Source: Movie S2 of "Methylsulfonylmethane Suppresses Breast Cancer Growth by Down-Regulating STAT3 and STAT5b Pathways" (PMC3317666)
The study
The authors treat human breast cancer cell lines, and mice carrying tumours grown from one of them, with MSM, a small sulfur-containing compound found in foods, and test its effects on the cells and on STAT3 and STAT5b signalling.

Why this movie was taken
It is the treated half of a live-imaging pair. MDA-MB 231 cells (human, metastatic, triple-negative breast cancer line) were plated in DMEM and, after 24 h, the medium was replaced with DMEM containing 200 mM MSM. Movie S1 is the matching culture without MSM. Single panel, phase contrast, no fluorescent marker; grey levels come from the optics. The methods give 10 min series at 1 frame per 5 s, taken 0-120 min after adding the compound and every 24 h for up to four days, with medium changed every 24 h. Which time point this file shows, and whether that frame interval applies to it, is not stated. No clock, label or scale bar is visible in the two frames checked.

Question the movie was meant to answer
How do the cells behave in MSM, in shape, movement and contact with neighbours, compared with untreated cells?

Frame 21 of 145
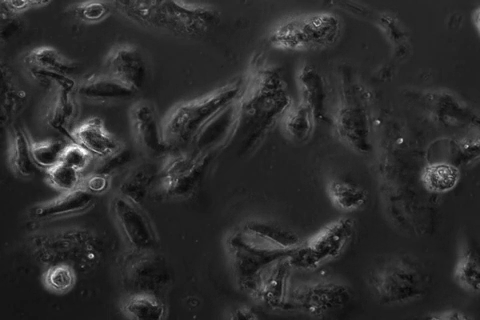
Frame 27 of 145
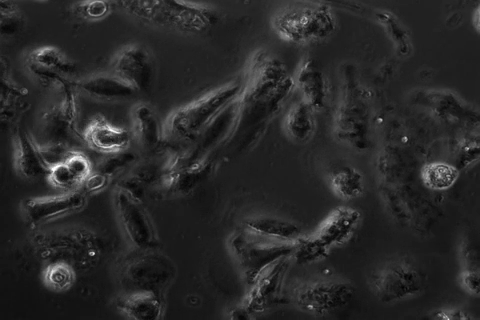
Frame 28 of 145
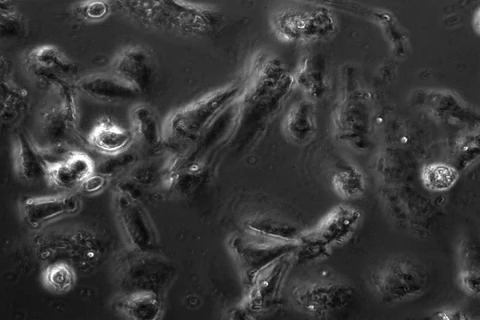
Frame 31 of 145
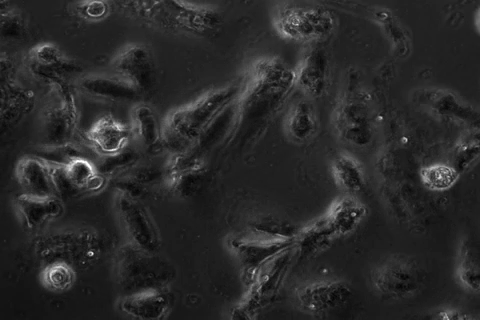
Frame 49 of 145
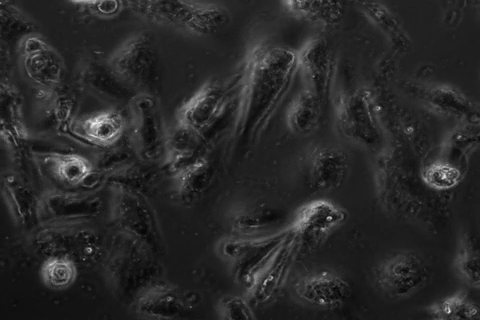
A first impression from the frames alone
One cell runs repeated contraction-release cycles, possibly with a rough rhythm, and never stays spread. Seen: the cell rounds, bulges, elongates or ruffles, then rounds again for the rest of the movie. Compact states fall near frames 9, 25, 38, 53, 76, 91, 110, 124 and 141, with extra roundings near 60, 128 and 136. Most gaps are about 13-19 frames. The cycle changes axis around 91-96, so the cell is not just pulled along one fixed tether. Inference: a cortical RhoA/myosin II or calcium oscillator may run in a cell whose adhesions fail before spreading stabilises. Established: rounded, poorly attached cells can show cortical oscillations, though usually much faster than this if the frame interval is minutes. Mitotic arrest is less likely because the cell becomes a spindle or teardrop. The compact frames were picked by eye, so the rhythm is a hypothesis.

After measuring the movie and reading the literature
Rounded cell writhes; steady rhythm not established
One rounded breast cancer cell keeps changing shape and never flattens through a treated movie, but a regular beat could not be established, and a similar unspread, shape-changing object is present in the untreated movie.

A cell that loses its grip on the dish rounds up, and its contractile cortex can keep pushing out blebs and bulges. The first reader saw such a cell in the MSM culture and proposed that it contracts roughly every 13-19 frames under a Rho/myosin or calcium oscillator. Neither cause nor drug-specificity can be tested here: there is no molecular marker, and I analysed one cell per movie.

The cell is real. From about frame 5 to 145 it stays bright and unspread, moving between round, teardrop, spindle and ruffled forms, and its long axis turns near frames 91-96. Its area varies by 16%, against 3% in a quiet rounded cell in the same field.

The beat is not established. None of four shape and halo traces is periodic alone over frames 5-145 (p = 0.08-0.38), although a jittered 16-frame rhythm as large as the other variation would be found in 93-99% of runs (20-41% at half that size). The strongest contrary result is a combined test, which shows a bump at lag 14 (p = 0.014-0.016). It fades with stronger detrending (p = 0.11-0.14) or another segmentation threshold (0.06-0.70), does not repeat at lag 28, and the same test also flags the untreated object at other lags. I treat it as a weak hint. Three of the nine compact frames picked by eye are brightness flashes, and objective roundness minima are irregular (CV 0.65).

The untreated movie, once padded duplicates are removed, contains a comparable object that extends knobs and stays unspread for over a hundred images. It may be more than one cell early on, but a later, cleaner segment gives a similar aspect-ratio range (1.11-1.59). The behaviour therefore cannot be credited to MSM.

Timing is inferred. Figure 6's 72 h stills look like the first frames, and 144 intervals of 10 min make 24 h. A neighbour's division around frames 19-25 makes 5 s frames implausible. At 10 min, faster cortical oscillations would be undersampled.

The best reading (about 78%) is irregular shape change of a loosely attached cell, partly jostled by neighbours; weak attachment and viability are inferences.

The passages and figures I read in the source paper do not describe this. Spontaneous blebbing of untreated MDA-MB-231 is published (PMC9016622), as are live round melanoma cells that never spread in 200 mM MSM (PMC2915910). What remains new is only a possible weak rhythm in one cell, at about 6%. Faster imaging of many rounded cells in both conditions, with a myosin inhibitor and a DNA marker, would decide it.

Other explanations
Chances share 100% with the best explanation (78%).
1) Slow oscillator at 13-19 frames (Rho/myosin or calcium): 6%. For: lag-14 bump, p = 0.005-0.006 in the reader's window. Against: threshold- and detrending-dependent, no repeat at lag 28, not in PC1, not in S1. No molecular evidence.
2) Fast regular oscillation undersampled: 4%. For: little frame-to-frame memory in AR. Against: no positive evidence; untestable at this sampling.
3) Deformation purely by neighbours or the thin arm: 4% as sole cause; a contribution is included in the best explanation. For: crowding, contact with the arm. Against: axis turns at 91-96; ruffles and internal contours change. Neighbour motion was not measured.
4) Slow dying/apoptotic blebbing: 4%. For: MSM is cytotoxic. Against: no collapse by frame 145, still changing shape. No viability marker.
5) Two overlapping or engulfed cells: 2%. For: double contours, frames 43-64 and 96. Against: phase halos can make these.
6) Mitotic arrest: 2%. For: long rounding. Against: spindles, teardrops, ruffles; the mitotic neighbour looks different and divides. No DNA marker.
Illumination flashes brighten frames 38, 53, 60 and 124 but do not cause the shape changes.

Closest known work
Nearest opened: PMC9016622: a subpopulation of MDA-MB-231 blebs spontaneously in standard culture, suppressed by a myosin II inhibitor. Same: cell line, untreated shape activity. Differs: blebs, no day-long tracking of a never-spreading cell.
PMC2915910 (opened): in 200 mM MSM a few round melanoma cells stay tethered, were never seen to spread, and live imaging showed they were not dead. Same: compound, dose, persistent unspread live cells. Differs: cell type; no shape cycling in passages read.
PMC5431940 (opened): drug-treated MDA-MB-231 round up and float while mostly viable. Differs: drugs, no shape dynamics.
PMC2705188 (opened): microtubule loss makes non-adhering cells contract; cites shape-oscillation papers (Paluch 2005, Pletjushkina 2001) that I did not open. Differs: drug-induced.
PMC7710677 (opened): regular local Rho pulses in adherent U2OS cells.
PMC10165398: abstract opening only, interphase rounding on partial detachment.
Left as new: only the untested possibility of a weak, hours-long rhythm.

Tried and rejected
Halo-threshold masks failed on elongated frames; replaced by convex hulls and moments. Rg p = 0.004 and area p = 0.029 at threshold 0.3, both at lag 8, set aside as slow drift at the window edge. S1 single-trace values over u30-144 (area and AR p = 0.003 at lag 8; halo p = 0.016 at lag 20) were not kept: in the cleaner u94-144 segment none is significant, though that segment has only 51 frames and halo is p = 0.064. Combined lag-14 bump tested over three thresholds and up to four detrendings and found fragile. Quiet right-hand cell: no single trace significant, but its detrended combined test reached 0.044 in the 13-19 window. S1's 691 frames rejected as a longer recording: duplicates of 145 images. No MSM paper on cell contractility found.

